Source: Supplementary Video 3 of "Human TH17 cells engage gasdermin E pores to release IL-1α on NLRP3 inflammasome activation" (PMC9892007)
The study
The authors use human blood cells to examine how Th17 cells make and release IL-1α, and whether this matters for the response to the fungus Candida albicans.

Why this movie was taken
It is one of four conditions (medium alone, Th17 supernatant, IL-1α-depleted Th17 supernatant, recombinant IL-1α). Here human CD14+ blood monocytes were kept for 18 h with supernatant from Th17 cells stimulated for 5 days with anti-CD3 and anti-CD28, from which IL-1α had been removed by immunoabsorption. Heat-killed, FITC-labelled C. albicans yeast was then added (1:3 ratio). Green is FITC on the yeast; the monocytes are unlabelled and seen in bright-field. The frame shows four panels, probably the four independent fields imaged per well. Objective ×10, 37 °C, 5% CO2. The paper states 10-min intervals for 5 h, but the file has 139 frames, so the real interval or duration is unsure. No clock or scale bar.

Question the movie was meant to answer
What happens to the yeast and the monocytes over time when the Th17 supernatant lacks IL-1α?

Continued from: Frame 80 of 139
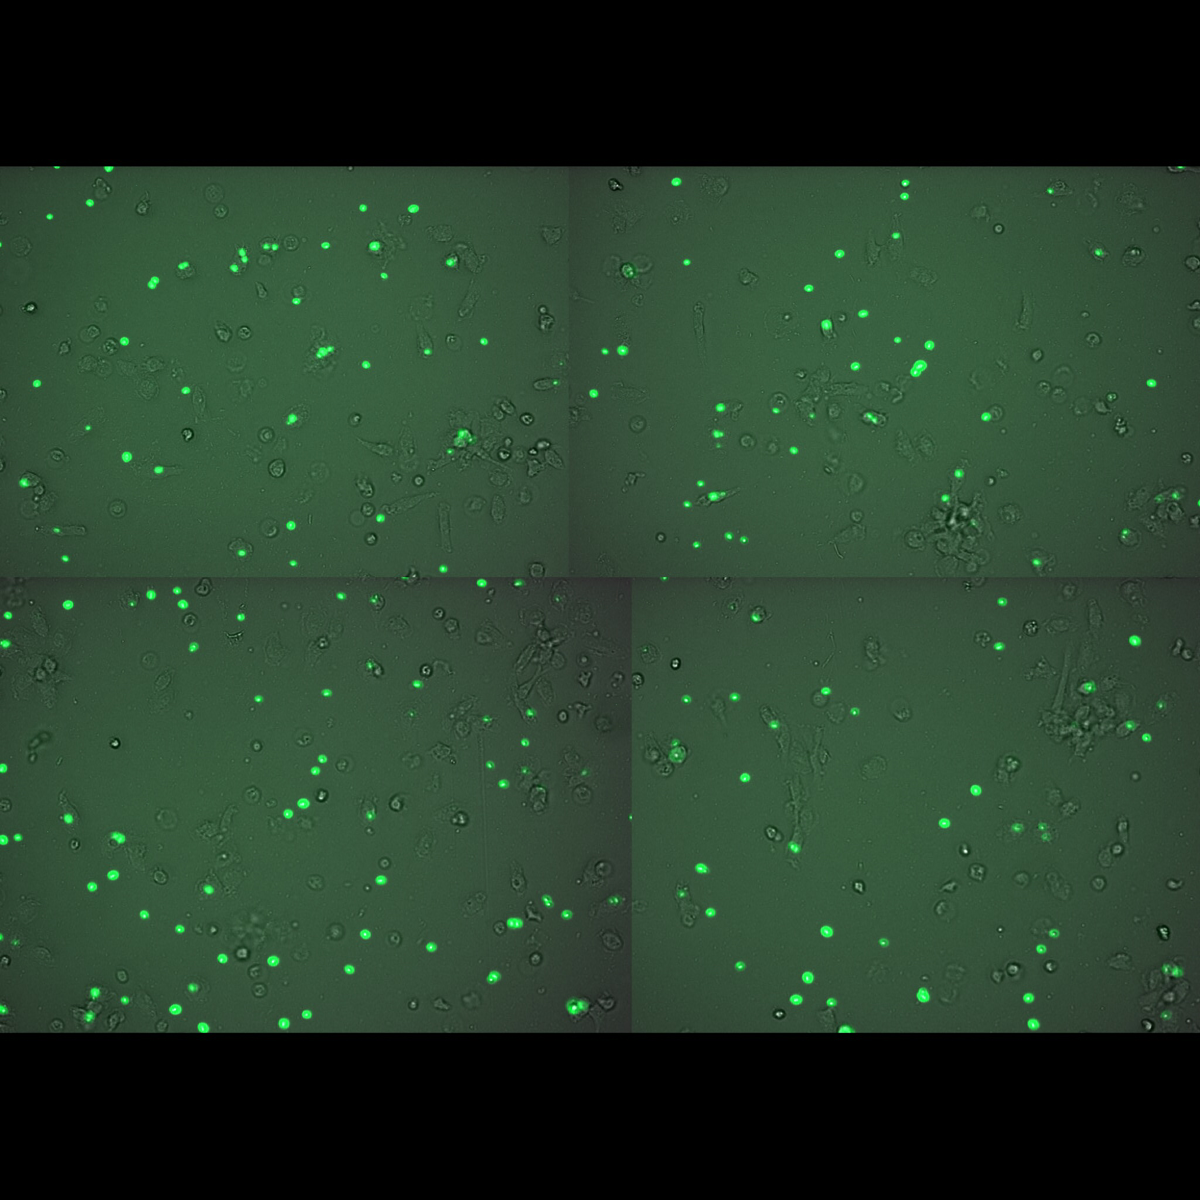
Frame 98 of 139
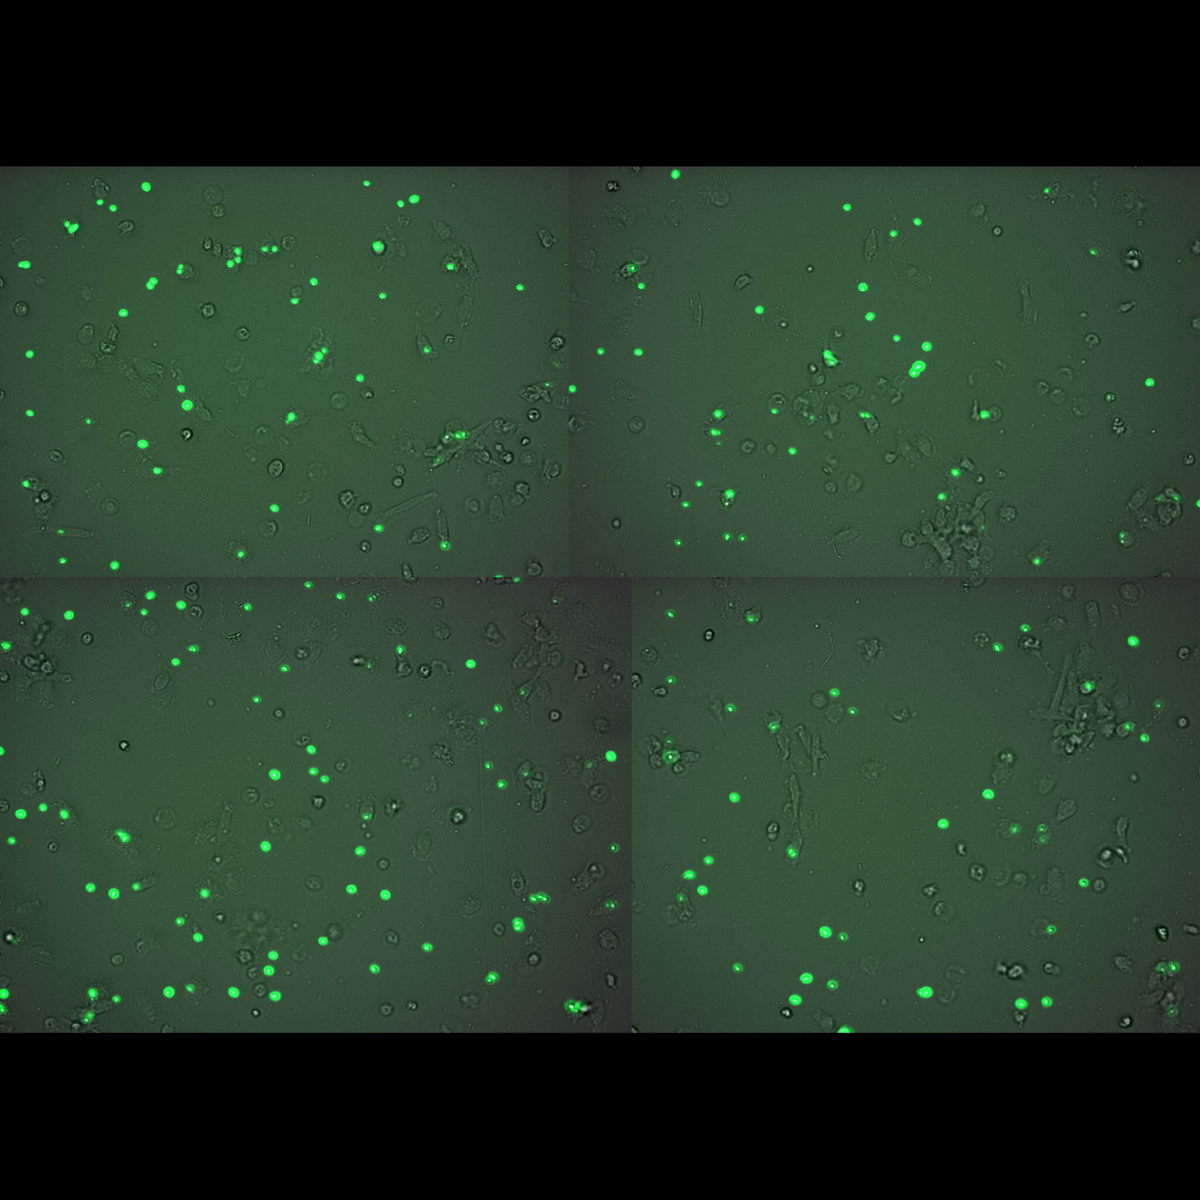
A monocyte that already carries yeast goes on to collect another. In one field, a cell with one bright yeast crawls toward a group of spread monocytes, trailing a long thin process behind it, and at about frame 88 meets a second bright yeast. The two then stay together on the same cell as it draws back, which fits active movement and retention more than drift. Whether either yeast is fully engulfed cannot be resolved.

At the large cluster, the flattened, yeast-laden part stretches into long processes while its FITC signal shrinks to a few small spots. This could reflect continued phagosomal quenching or the load spreading between cells, though yeast leaving unseen is also possible. A polarised monocyte near the spread cells still carries its yeast at one end.

Meanwhile, free yeast keep sliding and regrouping, and a defocused one is briefly seen, probably still sinking. Yeast in focus have not become fewer, and drifting yeast have also faded somewhat since early in the movie, so slow dimming alone is weak evidence for quenching. Other clusters stay anchored and gain little, so there is still no broad recruitment or clearance.

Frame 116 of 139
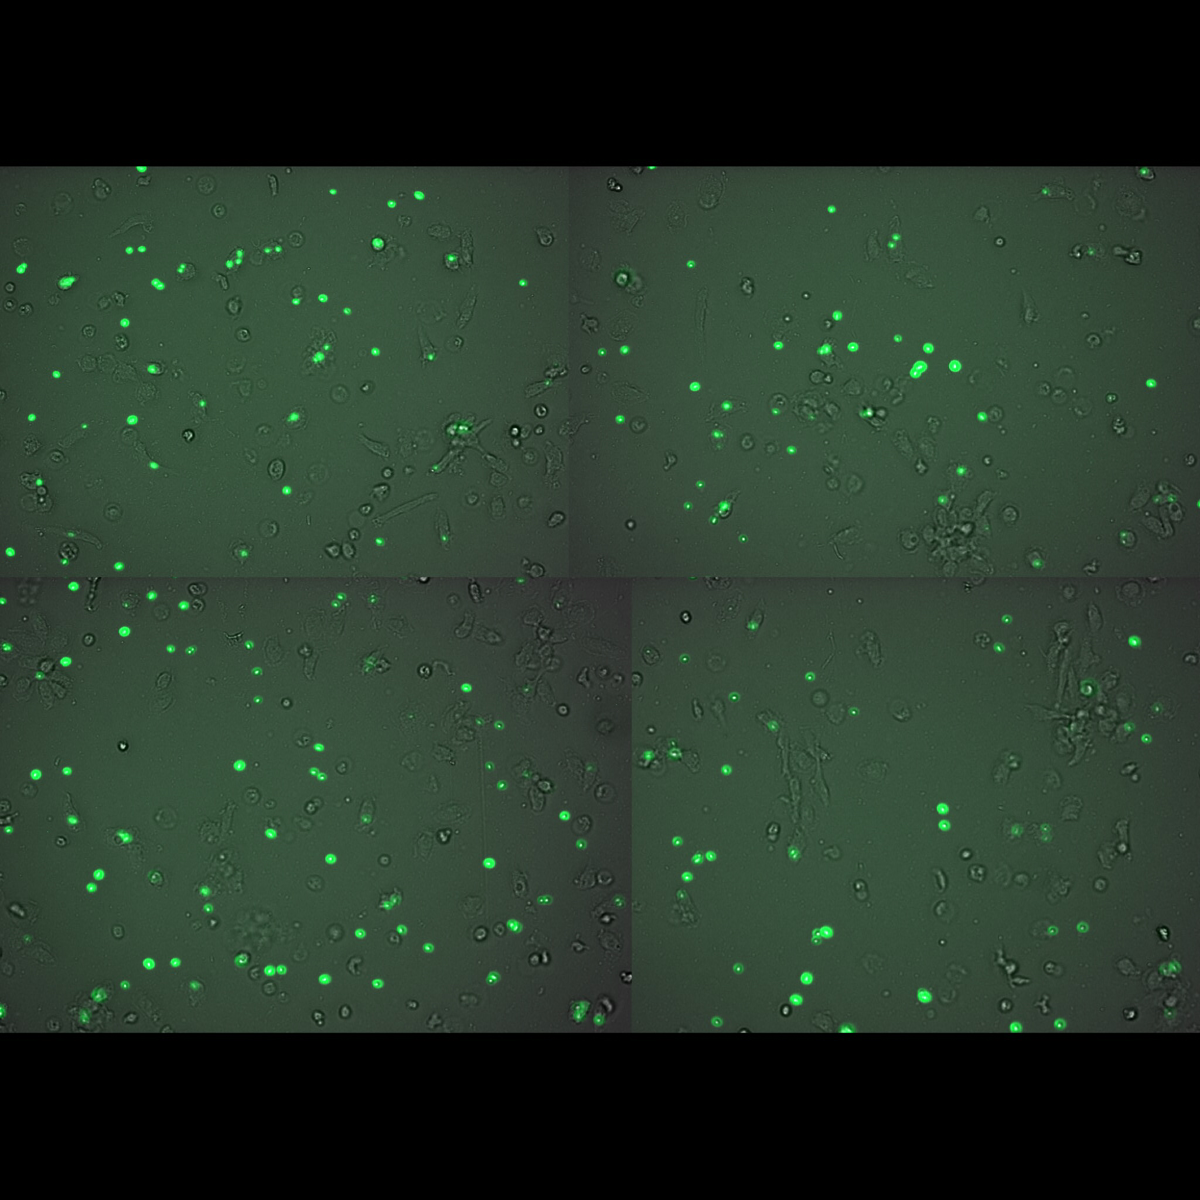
Monocytes make several captures in this interval. Two elongated cells each have a yeast at one end as it opens. In one, the yeast passes into the cell within two or three frames and shrinks to a small spot that stays there. In the other, it dims within about five frames while the cell retracts and rounds up around it. A third yeast lands on a petal-like cluster at about frame 100, and between frames 104 and 105 its signal drops to about half its area and then stays beside the central cell. All three fit engulfment, with phagosomal quenching or shading dimming the FITC. Nearby free yeast stay bright.

In the same field, an irregular monocyte with short processes picks up one bright yeast at about frame 109 and a second at 112. It briefly appears as one large ring-like body, then becomes an uneven clump that keeps changing shape and moving. This cell gathers targets by crawling.

The petal-like cluster was already open, but rounded cells over it shift position. Another bright yeast reaches its edge only near the end, without dimming. The yeast-bearing group in another field draws into a star of processes, its FITC mainly at the centre. Many bright yeast remain free, so clearance is still partial.

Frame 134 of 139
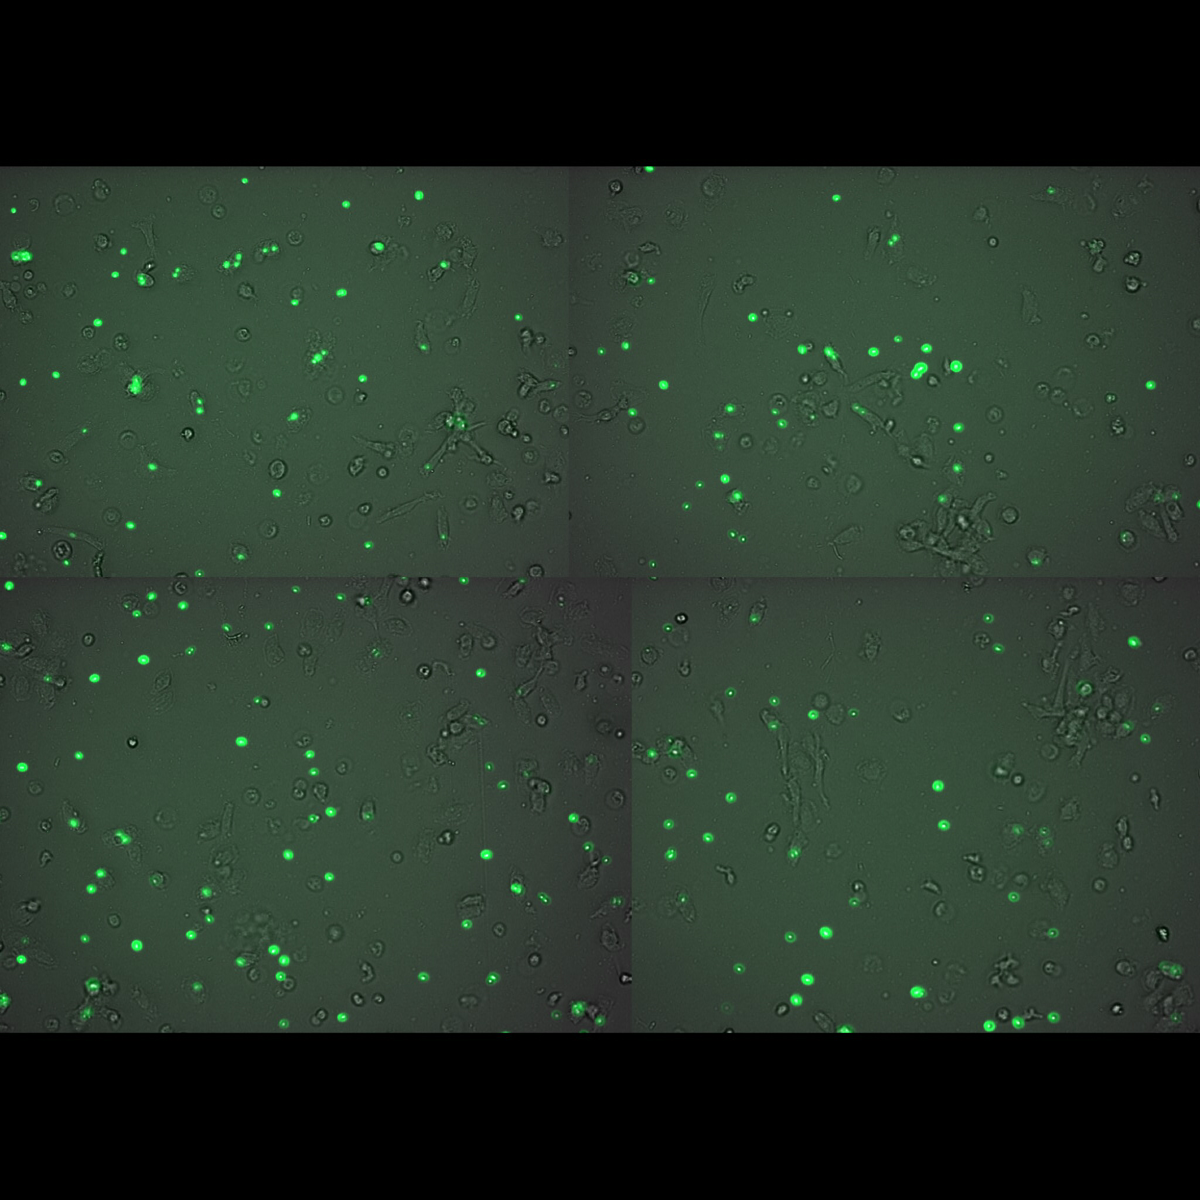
A monocyte visibly goes and fetches a free yeast here. In one field, an unlabelled cell passes over a dim yeast without taking it, stretches out with a long process, and at about frame 124 reaches a bright yeast that has scarcely moved for many frames. Cell and yeast then round into one large, bright body, which becomes an uneven clump and is carried to a neighbouring monocyte that already holds yeast. This is capture on the spot by a migrating cell, although engulfment itself cannot be confirmed, and the brief swelling probably reflects the rounded cell lifting its load above focus. Close by, a defocused yeast sinks into view at frame 123 and stays on another yeast-bearing monocyte.

In another field, compact monocytes near the yeast lengthen into polarised cells with FITC at one end, so carrying yeast does not stop actin-driven spreading. The monocyte that had gathered two yeast moves away with its load, changing shape as it goes and jostling yeast in its path, while yeast farther off show only short wandering shifts. This favours crawling over drift.

Many yeast remain bright and uncaptured near the end, and the number in focus has changed little. Whether the missing IL-1α limits uptake requires the companion movies.

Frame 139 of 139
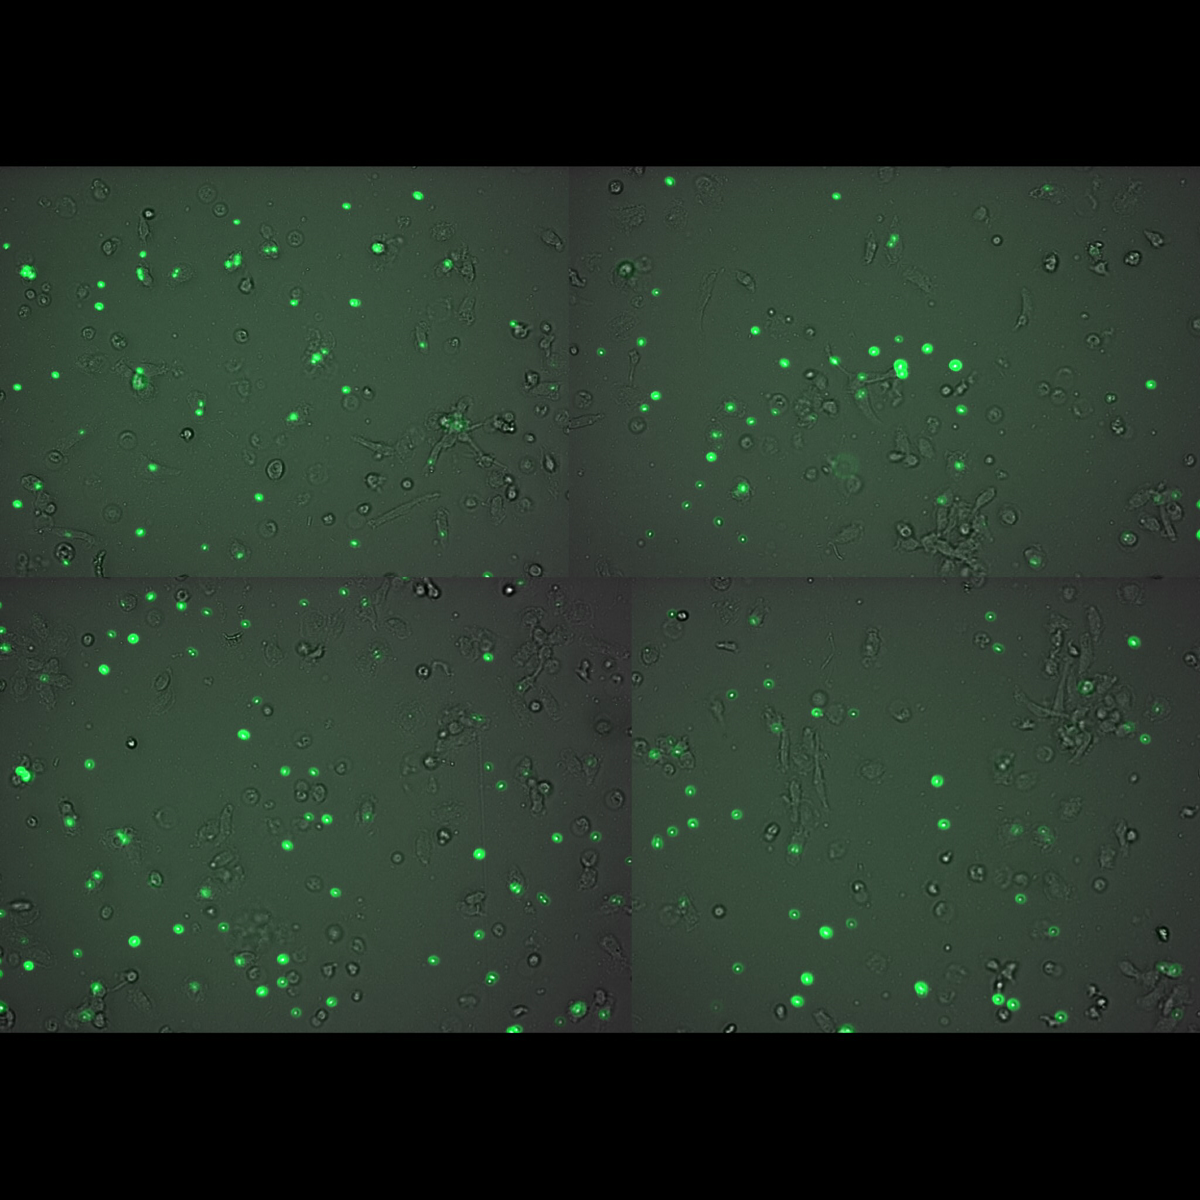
Monocytes are still reaching new yeast as the recording ends. In one field, an elongated monocyte extends a thin process to a pair of bright yeast that has hardly shifted for a very long time. At frame 135, as the process arrives, the yeast shift for the first time and their image swells abruptly. The process then stays in contact. This looks like the cell tugging or lifting its target, an early step toward capture, though a third yeast landing at that moment is possible.

In another field, an irregular FITC-bearing body, probably a yeast-laden monocyte, enters from the edge together with several unlabelled cells and closes within about three frames on a bright yeast that had stayed still, until they form one clump. Some nearby yeast stay fixed, which favours crawling, but a loose group carried in together is not excluded. Chemotaxis is only a guess, and contact does not show engulfment.

The star-shaped group stays anchored with its yeast mainly at the centre, and other clusters gain little. A defocused yeast is still sinking into view. Many yeast are still bright and apparently free. Without IL-1α, then, these monocytes can still crawl, hold yeast and probably engulf some, but this movie shows no broad gathering or clearance.

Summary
Human monocytes recognise, hold and probably engulf dead yeast a few at a time, while gravity and drift do much of the delivery. Frame 1 shows about 60 yeast in focus, mostly free; about 150 are in focus by frame 26, and roughly that many remain at the end. By frame 26 clusters have opened and several monocytes carry smaller, dimmer yeast. Between frames 26 and 44 a yeast at the edge of one cell moves in and fades while a free neighbour stays bright. At about frames 63 to 75 a yeast is held at a cell's tip, drawn in and dimmed. One cluster cell gathers two yeast by frame 48, rounds up, then spreads again by frame 80. Captures are most evident at frames 98 to 116, and from frame 80 onward loaded or migrating monocytes crawl to further yeast. Acid quenching in phagosomes fits the sharp local dimming, since heat-killed Candida glabrata, a related yeast, is found in acidified phagosomes (PMC4006850). A slower general fading affects drifting yeast too. Two companion movies have 151 frames, exactly 5 h at 2-min intervals, so this one probably lasts about 4.6 h.

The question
In supernatant depleted of IL-1α, monocytes still adhere, spread, crawl and capture yeast, but patchily, and many yeast stay bright and apparently free at frame 139. Uptake itself is not proven, because brightfield at ×10 cannot separate internal from attached yeast. Compared with the other movies, dimming here resembles medium alone. Around frames 35 to 43, small, dim FITC signals make up about 12% of yeast here and 10% in medium, against about 40% with complete supernatant or recombinant IL-1α. Around frames 85 to 93 the figures are 23%, 29%, 56% and 43%. This is consistent with IL-1α promoting uptake. The comparison is crude: each movie shows one well, monocytes look sparser here, and starting FITC brightness differs. The depleted supernatant is not simply equivalent to medium, since about half the tracked yeast lie still here, as in complete supernatant, against under a fifth in medium. Free-yeast counts are a poor measure of clearance, because yeast keep arriving and drifting.

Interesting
First, yeast in a neighbouring pair of monocytes dim by frames 26 to 44 and are still visible in nearly the same places at frame 139. This could mean early acidification followed by slow degradation. I am fairly sure they are retained, less sure of the cause. Dual labelling with pHrodo and a pH-insensitive dye, with bafilomycin, would test it.

Second, most clusters open and radiate yet gain few yeast, while some single cells carry several. One petal-like cluster did take and keep a yeast at frame 105, so clustered cells can capture. They may be less phagocytic, or may simply meet fewer yeast. Uptake per cell, normalised to contacts, and dispersing clusters beforehand would help.

Third, loaded monocytes do not stop hunting. One takes a second yeast at about frame 88, another takes two in succession at frames 109 to 112 and keeps crawling, and a probably loaded cell reaches another at frame 139. A few cells may therefore account for much of the uptake. Examples are few; tracking nuclear-labelled monocytes, with inert beads to measure flow and actin inhibition, would show whether a first capture makes a second more likely.

